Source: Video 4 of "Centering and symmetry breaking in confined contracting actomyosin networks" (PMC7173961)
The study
The authors enclose cytoplasmic Xenopus egg extract in cell-sized water-in-oil droplets. Actin networks form inside and contract continuously under myosin-driven forces, gathering particulates into a dense aggregate around the contraction center. The authors study what sets the position of this aggregate within the droplet.

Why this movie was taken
It is one of the magnetic perturbation experiments. Superparamagnetic beads, 1 µm across, are added to the extract and become trapped in the aggregate. The droplet lies near the wall of a rectangular glass capillary. A magnetic needle is placed to one side, 100-300 µm away, held for roughly 40-120 s to apply a horizontal force, then removed. Top: bright-field. Bottom: spinning disk confocal of the same field, with actin labeled by GFP-Lifeact; the aggregate appears there as an exclusion zone. Single plane, one frame every 2 s; printed clock (min:s) runs from 00:00 to 09:40. Scale bar 40 µm. The capillary wall causes some optical artifacts, and the whole droplet may shift.

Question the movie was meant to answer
How do the aggregate's position and the surrounding actin network behave during and after the magnetic force?

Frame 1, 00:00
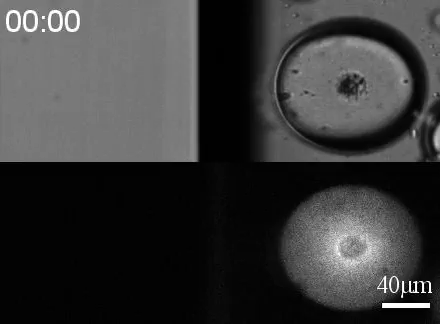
The droplet works as an artificial cell: Xenopus egg extract in oil supplies actin, nucleators, myosin and disassembly factors, with no nucleus or adhesion to hold anything in place. In this system, filaments assemble throughout the volume, myosin contracts the network inward, and turnover returns subunits to the cytosol, so the flow can persist indefinitely. The moving network sweeps particulates, here including the superparamagnetic beads, into an aggregate around the contraction center.

The network now looks like an established, near-symmetric contracting state. GFP-Lifeact reports actin that is sparse at the periphery and rises to its densest in a shell around the aggregate, as expected when converging flow concentrates filaments faster than turnover removes them; a single frame cannot show the flow itself. The aggregate, roughly 25 µm across in a droplet of about 115 µm, is a dark granular cluster in bright-field and an actin-poor disc in fluorescence, and it sits almost exactly at the middle. No needle is visible yet, so this is probably the unperturbed baseline.

Pulling on the beads will test whether this central position is actively maintained. A restoring mechanism, through network mechanics or cytosol flow through the network, should resist displacement and recenter the aggregate after release; without one, it should stay where it was left.

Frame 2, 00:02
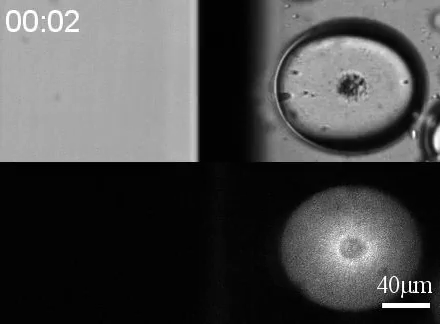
The contracting network did not visibly change over these 2 s: the aggregate stays at the middle of the droplet, and GFP-Lifeact still reports the same dense actin shell around it, thinning evenly toward the periphery. The bright-field image brightens across the whole field, including outside the droplet, so this is a lamp or exposure change rather than a response of the extract.

A steady pattern need not mean a still network. In a symmetric droplet of the same study (Video 1), the network flows inward at roughly 5-15 µm/min, faster farther from the center, so actin would move inward by less than about half a micrometre in 2 s, too little to judge here. The unchanged actin profile fits a balance in which assembly and disassembly offset the inward transport, but two frames cannot prove it. With no needle in view and no displacement of the aggregate, this still looks like the baseline before the pull.

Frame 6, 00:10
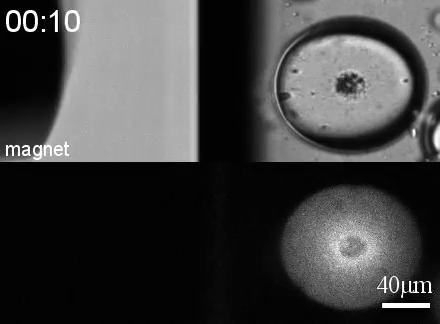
The system stays in its baseline state until 00:08, with the aggregate central and the actin shell even. By 00:10 the needle is in place, its edge roughly 240 µm from the aggregate, so the trapped beads now feel a sideways pull that the contractile network did not generate.

A small free particle in the needle-facing periphery answers at once: until 00:08 it hardly moved, and now it is a streak about 9 µm closer to the needle, so it must be magnetic and only weakly held. Sparse peripheral actin probably lets a bead this small pass through its pores, although the bead could also lie outside the network. A second particle beside it barely moves.

The aggregate in bright-field has shifted only about 1.5 µm toward the needle while the droplet's edge stays put, so it is just starting to move, slowed by the dense network and cytosol it must drag. GFP-Lifeact shows no displacement yet, but the needle is absent from that image, which was therefore probably taken just before it arrived; the lag says nothing about coupling between aggregate and shell.

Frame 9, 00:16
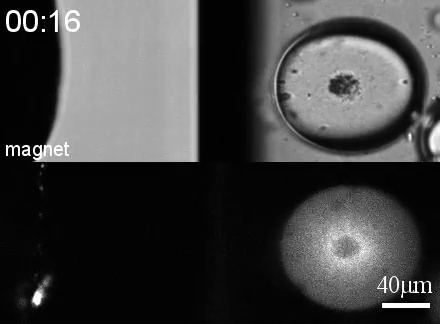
The magnetic pull now displaces the aggregate: its trapped beads drag it about 5 µm toward the needle in 6 s while the droplet boundary hardly moves. The granular cluster in bright-field and the GFP-Lifeact exclusion zone shift together, so the aggregate itself has moved through the extract, and the slight shift at 00:10 was the start. It moves fastest in the first seconds and is already slowing by 00:16.

The dense actin shell travels with it and still encloses it on all sides. That suggests the aggregate is mechanically coupled to the surrounding network, though filaments assembling and converging around the new position could contribute. At nearly 1 µm/s, the aggregate moves several times faster than the inward network flow in a symmetric droplet of the same study (Video 1, roughly 5-15 µm/min), so the external pull overwhelms contraction and the network yields rather than anchoring the aggregate rigidly.

The free bead that streaked at 00:10 is lodged at the needle-facing interface by 00:12, about 20 µm from where it sat, so it outran the aggregate several-fold. A second small particle on that side moves toward the needle by only about 3-4 µm; it is probably held in network that is being dragged. Whether a restoring force builds up cannot be judged yet.

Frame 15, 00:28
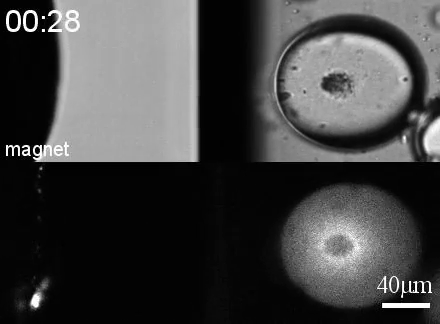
The aggregate keeps yielding to the magnetic pull at a now steady pace: it moves another 5-6 µm toward the needle in 12 s, about 0.5 µm/s, and lies roughly 10 µm off center. The drop from nearly 1 µm/s happened mainly within the first seconds of the pull; since then the speed has hardly changed. A quick first displacement followed by steady creep is what a viscoelastic network would do, giving elastically at first and then flowing as turnover and crosslink release relax the stress. A steadily growing spring-like resistance is not seen, though a centering force weaker than the pull could be present.

GFP-Lifeact shows the dense actin shell still moving with the exclusion zone, without an obvious gap behind it. Small granules 20-30 µm from the aggregate's center, both behind and ahead of it, move toward the needle at about 25-30 µm/min, close to the aggregate's own speed, so the aggregate carries a broad region of network with it rather than slipping through.

The second small particle on the needle-facing side also moves outward by about 3-4 µm, opposite to the expected inward flow, whereas specks at the droplet edge follow only the droplet's slight shift. It is probably carried by this dragged network, though it may also bear beads.

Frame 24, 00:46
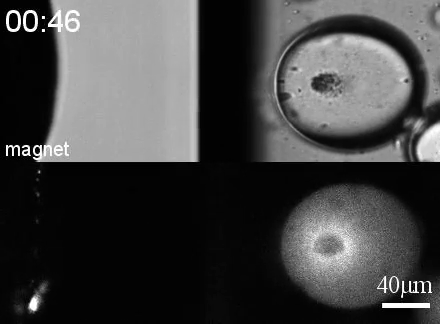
The magnetic pull keeps driving the aggregate outward, by another 8 µm or so in 18 s, leaving it about 18 µm off center. The rate stays near 0.5 µm/s although the displacement has almost doubled: a simple spring should slow it further. The network continues to behave like a yielding fluid, probably because turnover relaxes stress as the aggregate advances. A centering force weaker than the pull remains possible.

GFP-Lifeact shows the dense shell still enclosing the exclusion zone, but the wider network is now lopsided. Actin brightens in a short zone on the needle side and thins over a longer distance behind, where the far periphery dims. Granules show why: those behind the aggregate follow at its speed or slightly faster, at about 30 µm/min, while those ahead are pushed outward at only about 16 µm/min. Network is thus drawn away from the far side and compressed against the near boundary, although convergence on the new position could add to this.

The aggregate's compact part leads while looser grains trail, perhaps because beads are unevenly distributed within it. The small particle ahead moves outward about 4 µm, less than the aggregate, so the gap narrows.

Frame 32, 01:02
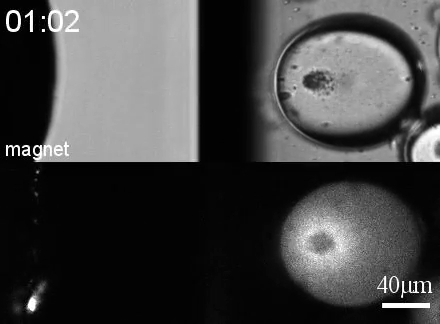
The magnetic force still outpaces any centering tendency. The aggregate moves steadily another 5-7 µm toward the needle in 16 s, without jumps, and now lies about 23 µm off center. Its speed, roughly 0.3-0.4 µm/s, is slightly below the earlier 0.5 µm/s. With the needle nearly stationary, a weak restoring force could be building, but denser actin ahead or drag near the boundary would also slow it, and the difference is close to measurement error.

GFP-Lifeact still reports a dense shell around the exclusion zone, with no actin-poor wake, so the network probably keeps remodeling as the aggregate passes. The asymmetry deepens: actin is crowded between the aggregate and the near boundary and sparser across the longer far side.

Loose grains still trail the compact part but follow it, so the aggregate is deforming rather than breaking up. The small particle ahead also moves outward by several micrometres, still against the expected inward flow.

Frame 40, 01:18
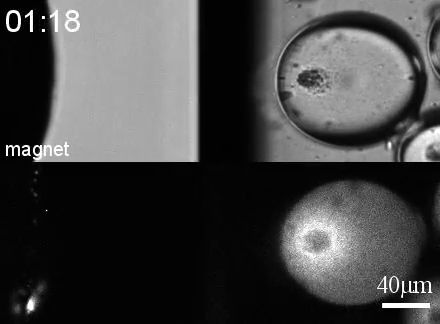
The network still gives way to the magnetic pull, but the aggregate is slowing: it moves another 4-5 µm toward the needle in 16 s, roughly 0.3 µm/s, and now lies about 27-28 µm off center. The needle has barely moved and the beads are closer to it, so the pull should not have weakened. This continued slowing makes growing resistance more plausible than the 01:02 frame alone did. A restoring force from the asymmetric network could cause it, as could drag from dense actin and the nearby boundary; release should help separate these.

GFP-Lifeact reports a closed, bright shell around the exclusion zone, with the far side still actin-poor, so convergence probably now centers on the displaced aggregate. The shell looks sharper and the grains better resolved from 01:10, but neighboring droplets also change then, suggesting a focus shift rather than loosening of the aggregate. The small particle ahead moves outward only 2-3 µm, and the aggregate keeps closing on it.

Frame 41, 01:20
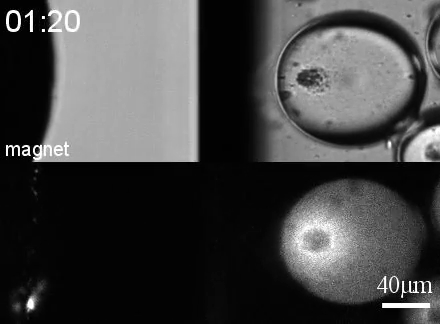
The system did not visibly change state over these 2 s: the beads are still under load, with the needle in place, and the aggregate gains at most about 1 µm toward it. That is compatible with the slow creep of the last interval, but too small to show whether the aggregate is still decelerating or nearing a balance between magnetic pull and resistance. The aggregate also moves about 1 µm sideways to the pull, but the droplet boundary shifts with it, so this is drift of the whole droplet rather than motion through the network.

GFP-Lifeact still reports a closed, dense actin shell around the exclusion zone and the same sparse far side. After about 70 s under force, this is long enough for much of the actin to have turned over, judging from turnover rates in similar extracts, so the lopsided pattern is probably being rebuilt continuously around the displaced aggregate rather than surviving as a passive deformation.

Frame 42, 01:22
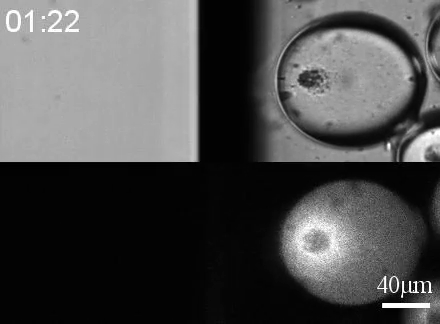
The magnetic force has now been removed, leaving the aggregate subject only to forces generated within the droplet. The needle is gone by 01:22, about 72 s after it appeared, and the aggregate remains roughly 27-28 µm off center. In bright-field the bead-rich cluster has already backed toward the middle by nearly 1 µm while the near boundary has not moved along that line, so a small recoil has probably begun; the GFP-Lifeact exclusion zone has not clearly followed. The droplet again drifts slightly sideways to the pull.

So far the recoil is tiny next to a displacement of about 30 µm, which suggests that the network stored little elastic strain, probably because filament turnover relaxed stress during the slow pull. The exact release time within these 2 s is unknown, so more recoil could follow. GFP-Lifeact still reports the dense shell around the exclusion zone and the actin-poor far side, and the loose grains still trail the compact part. Any centering should therefore start from this asymmetric network; sustained return would favor active recentering, whereas staying put would mean the network simply yielded.

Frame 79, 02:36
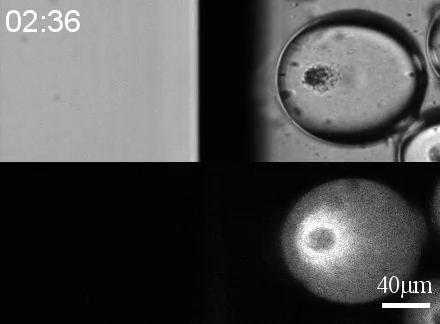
The aggregate begins to recenter under forces generated inside the droplet, but only after a pause. In the first 8 s or so without the needle it slips back by about 1-1.5 µm, a small recoil that fits the release of residual elastic strain. It then stands still for about half a minute, to about 02:02, still nearly 27 µm off center. From then on it moves steadily inward, by about 3 µm by 02:36, at roughly 5 µm/min and several times slower than the magnetic pull. A return that starts this late and then continues cannot be elastic recoil, so it favors a weak, actively generated force and argues against the network having simply yielded for good.

The start of the return coincides with a change in the network. During the standstill, GFP-Lifeact shows dense actin filling the space up to the near boundary; from about 02:02 it withdraws into a more compact shell and leaves a rim little more than half as bright by 02:36. Perhaps network pressed against or attached to that boundary held the aggregate until contraction pulled it free, but the timing alone does not show which caused which. The far side stays sparse.

Contraction did not stop meanwhile. The small particle near the boundary drifts about 3 µm inward during the standstill, reverses its earlier outward course and nearly touches the aggregate by 02:36, so it is carried by converging network.

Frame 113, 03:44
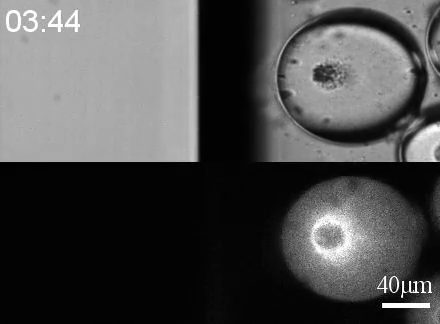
The internal centering force keeps acting: with no needle present, the aggregate moves another 7 µm or more toward the middle in 68 s, leaving it 18-20 µm off center. It advances steadily at roughly 6-8 µm/min, at least as fast as when the return began. Relaxing elastic strain should fade with time, so a sustained pace fits a force that contraction keeps renewing, probably because more network flows in from the long side and drags harder against the cytosol.

GFP-Lifeact shows the shell becoming lopsided. The dense actin that had filled the near side closes up behind the moving aggregate into a thin, sharp rim, while a broad, graded zone remains toward the center, so the larger network lies on the side the aggregate moves toward. Granules on the near side move inward at about 7 µm/min, keeping up with the aggregate, as expected if network there is being drawn in. The exclusion zone widens by a micrometre at most.

The compact beads, which led under the magnet, now trail the loose grains, so the aggregate returns without rotating. The small particle that had been approaching reaches the compact beads at about 02:42 and merges with them, so inward flow is still feeding the aggregate; the specks lodged at the boundary stay behind.

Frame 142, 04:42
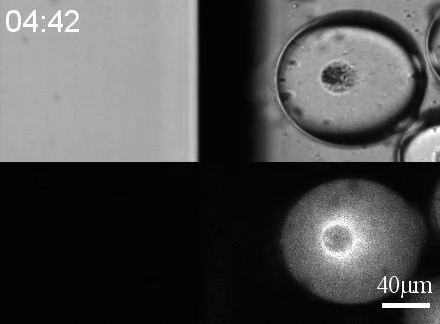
The centering force keeps carrying the aggregate inward. It moves about another 7 µm in 58 s, without jumps, and now lies roughly 12 µm off center, while the droplet mainly drifts slightly sideways to the return path. At about 7 µm/min the return is no slower than before, and perhaps faster. An overdamped linear spring should slow as displacement shrinks, so the resistance or the effective force must also be changing. Drag may fall as the aggregate leaves the boundary, or the contracting network may still be recovering from the pull.

GFP-Lifeact shows a more even shell. The thin rim toward the near boundary has gained a broader graded zone, although more actin still lies toward the center. Filaments assembling in the widening space behind the aggregate are probably contracting inward, rebuilding a more symmetric flow.

The aggregate itself rounds up, its loose grains now packed closer to the compact part, consistent with more even inward convergence. The specks lodged at the near boundary stay put, so they are not held in the moving network.

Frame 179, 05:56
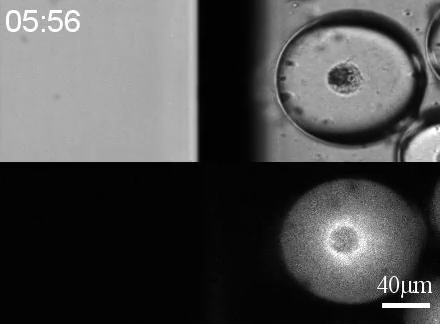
The centering force brings the aggregate closer to the middle, but the return is now slowing. The aggregate moves another 5-6 µm in 74 s, steadily and without jumps, in a droplet that barely shifts, and lies about 6 µm off center. Its speed has dropped from about 7 to roughly 4-5 µm/min while its offset has about halved, as expected if the net restoring force weakens as the two sides of the network become more alike. The spring-like behavior missing at 04:42 therefore appears here, probably because the network has largely recovered from the pull; higher drag could also slow the aggregate.

GFP-Lifeact supports that recovery: the sharp rim toward the needle side has softened into a broader graded zone, and the actin profile is nearly even around the exclusion zone, with somewhat more actin still toward the center. Small granules 25-30 µm from the aggregate's center drift toward it from both sides at about 5 µm/min, most consistently on the far side, so contraction is drawing material in and is no longer confined to one side.

The compact beads still trail on the former needle side, so the aggregate keeps its orientation as it moves.

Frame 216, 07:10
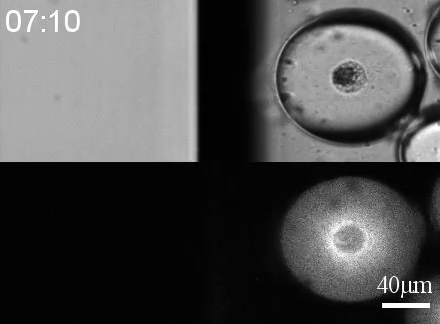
The centering force has nearly finished its work. The aggregate creeps another 3-4 µm inward in 74 s and lies only about 3 µm off center, while the droplet mainly drifts slightly across the return path. Speed falls from about 4-5 to 3-4 µm/min as the offset again roughly halves, with no sign of overshoot. This supports the spring-like, overdamped return suggested at 05:56: the net force fades as the network on the two sides becomes equal. Contraction itself continues, since granules keep drifting toward the aggregate from both sides at about 5 µm/min. Offsets this small carry about 1 µm of error.

GFP-Lifeact now reports actin grading outward almost evenly on all sides, close to the baseline pattern. The shell is softer and the exclusion zone between 1 and 2 µm wider, continuing a slow growth during the return. Material gathered by the inward flow could enlarge the aggregate, as could slight loosening or a focus change. The compact beads still sit on the former needle side, so recentering restores the aggregate's position without erasing its internal asymmetry.

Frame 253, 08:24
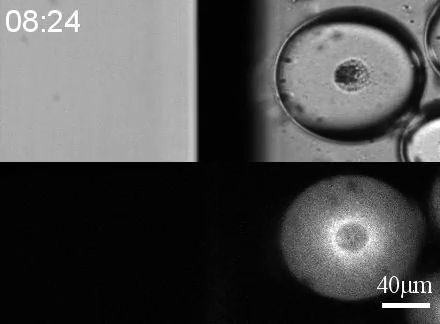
The centering force has brought the aggregate back to the middle, within measurement error. With no needle present, the aggregate moves another 2 µm or so away from the former needle side in 74 s and ends about 1 µm off center; its slight movement across that path matches the droplet's own drift. Since 04:42 the offset has roughly halved or better in each interval of about 75 s (12, 6, 3, then about 1 µm). That supports an overdamped restoring force that fades near the center, although the last value is poorly resolved.

Contraction has not faded with the return. Granules drift toward the aggregate at about 6 µm/min from both sides, and GFP-Lifeact still reports a dense shell grading outward almost evenly, so inward flows on opposite sides now look nearly balanced. This even pattern fits both asymmetric network forces and cytosol flow through the network, so it does not identify the centering mechanism.

The exclusion zone widens by only about another micrometre, so the aggregate is probably still growing or loosening slowly. The compact beads remain on the former needle side: the balance concerns the whole aggregate's position, not its internal arrangement.

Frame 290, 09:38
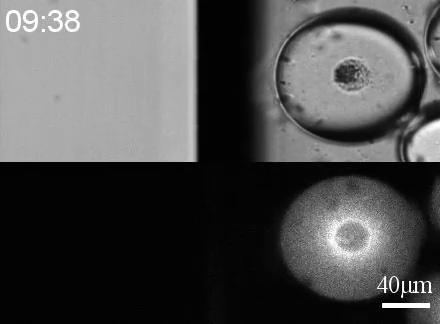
The contracting network now holds the aggregate at the middle: over 74 s it shows no net movement relative to the droplet boundary beyond about 1 µm, so the approach has ended in a stable position without visible overshoot. Having slowed as the offset shrank, the aggregate stops where it sat before the pull. Meanwhile granules on the far side still drift toward it at about 6 µm/min, so it is not that contraction has run out; balanced forces at a preferred position fit better. The flow on the former needle side is not resolved in this interval.

GFP-Lifeact still reports a dense shell grading outward nearly evenly, so assembly, contraction and disassembly are probably still in balance. The small differences in shell sharpness are no larger than frame-to-frame variation. The exclusion zone is about 25 µm wide against about 19 µm at the start, so the aggregate regains its position but not its size. The compact beads stay on the former needle side.

Overall, the network yielded to about 72 s of force, recoiled by only 1-2 µm, paused for about half a minute, then recentered the aggregate over roughly 6 min. That supports active centering, but the movie cannot separate asymmetric network forces from cytosol flow through the network.

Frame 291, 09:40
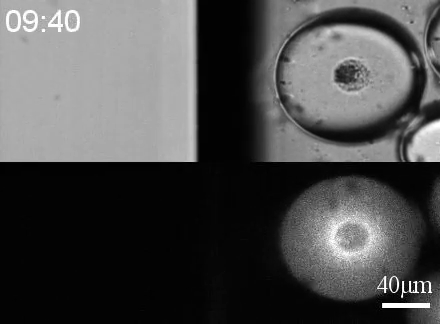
The system did not visibly change over these last 2 s. The aggregate stays at the middle of the droplet, with its compact beads still on the former needle side, and GFP-Lifeact reports the same dense actin shell grading outward nearly evenly. Small differences in brightness around the shell are no larger than the flicker between neighboring frames, so they do not indicate local assembly or contraction.

An interval this short adds little evidence of stability; that rests on the preceding 74 s without net movement. The movie therefore ends with the aggregate's position and the surrounding actin pattern both close to baseline, about 8 min after release, although the actin-poor zone is wider than at the start. Continuous turnover and contraction probably maintain this state, with inward forces balanced on opposite sides: granules drifted inward on the far side up to this point, but 2 s is too short to see that flow.

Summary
Actin in the extract droplet assembles throughout, and myosin contracts it inward while turnover returns subunits to the cytosol. This known cycle (PMC8465277) gathers particulates and beads into an aggregate, seen here as an actin-poor zone inside a dense GFP-Lifeact shell. At 00:00-00:08 the aggregate sat at the middle with a near-symmetric network.

From 00:10 the magnet pulled the beads. The aggregate moved at nearly 1 µm/s for a few seconds, then crept at about 0.5 µm/s, slowing to about 0.3 µm/s, and lay roughly 27-28 µm off center when the needle was gone at 01:22. The shell and granules around it traveled along, so actin crowded toward the near boundary and thinned on the far side.

After release the aggregate recoiled by only 1-2 µm and then stood still until about 02:02. It then returned over minutes, to about 12 µm off center by 04:42, 6 µm by 05:56 and 1 µm by 08:24. It stayed central until 09:40 as the actin profile became nearly even. Turnover probably let the network yield to the pull, and continued contraction probably powered the return: granules kept drifting inward at about 5-6 µm/min.

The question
The movie clearly answers how position and network pattern behave, in this one droplet. Under force (00:10-01:20), the aggregate is dragged toward the magnet while its dense actin shell stays closed and the surrounding network becomes lopsided. After release (01:22), it recoils slightly, pauses, recenters slowly (02:02-08:24) without resolvable overshoot, and then holds (09:38). The network regains near symmetry with it; 00:00, 01:22, 02:36 and 09:40 show this best. Return to the original position, after a pause that elastic recoil cannot explain, supports an active centering force weaker than the magnetic pull. Granule drift shows that inward flow continues, but force and cytosol flow are not measured, so the movie cannot separate asymmetric network forces from cytosol flow through the network.

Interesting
1. The return did not start at release. The aggregate waited about 30-40 s, and moved only as dense actin withdrew from the near boundary. Network pressed against or attached to that boundary may hold the aggregate until contraction frees it. In the companion droplet of Video 5, actin stays dense at the near boundary and the aggregate goes on to reach it. I am confident of the pause, less so of its cause. Test: vary how close the aggregate is pulled, and how strongly actin binds the interface, while mapping flow.

2. The compact beads stayed on the former needle side until 09:40, and the actin-poor zone widened from about 19 to 25 µm. The aggregate may behave as a cohesive gel that hardly mixes or rotates while it gathers new material. Confidence is moderate, because focus changed once during the pull. Test: track individual beads in 3D and bleach marks in a labeled aggregate.

3. Two small particles near the needle side behaved differently. One shot about 20 µm to the interface within about 4 s and was not swept back. The other moved slowly outward, then was carried inward and joined the aggregate at about 02:42. The first was probably a bead free in sparse network, the second one held in it. Confidence is moderate, because either could lie outside the actin plane. Test: use labeled beads of different sizes and coatings, imaged in 3D with the network.

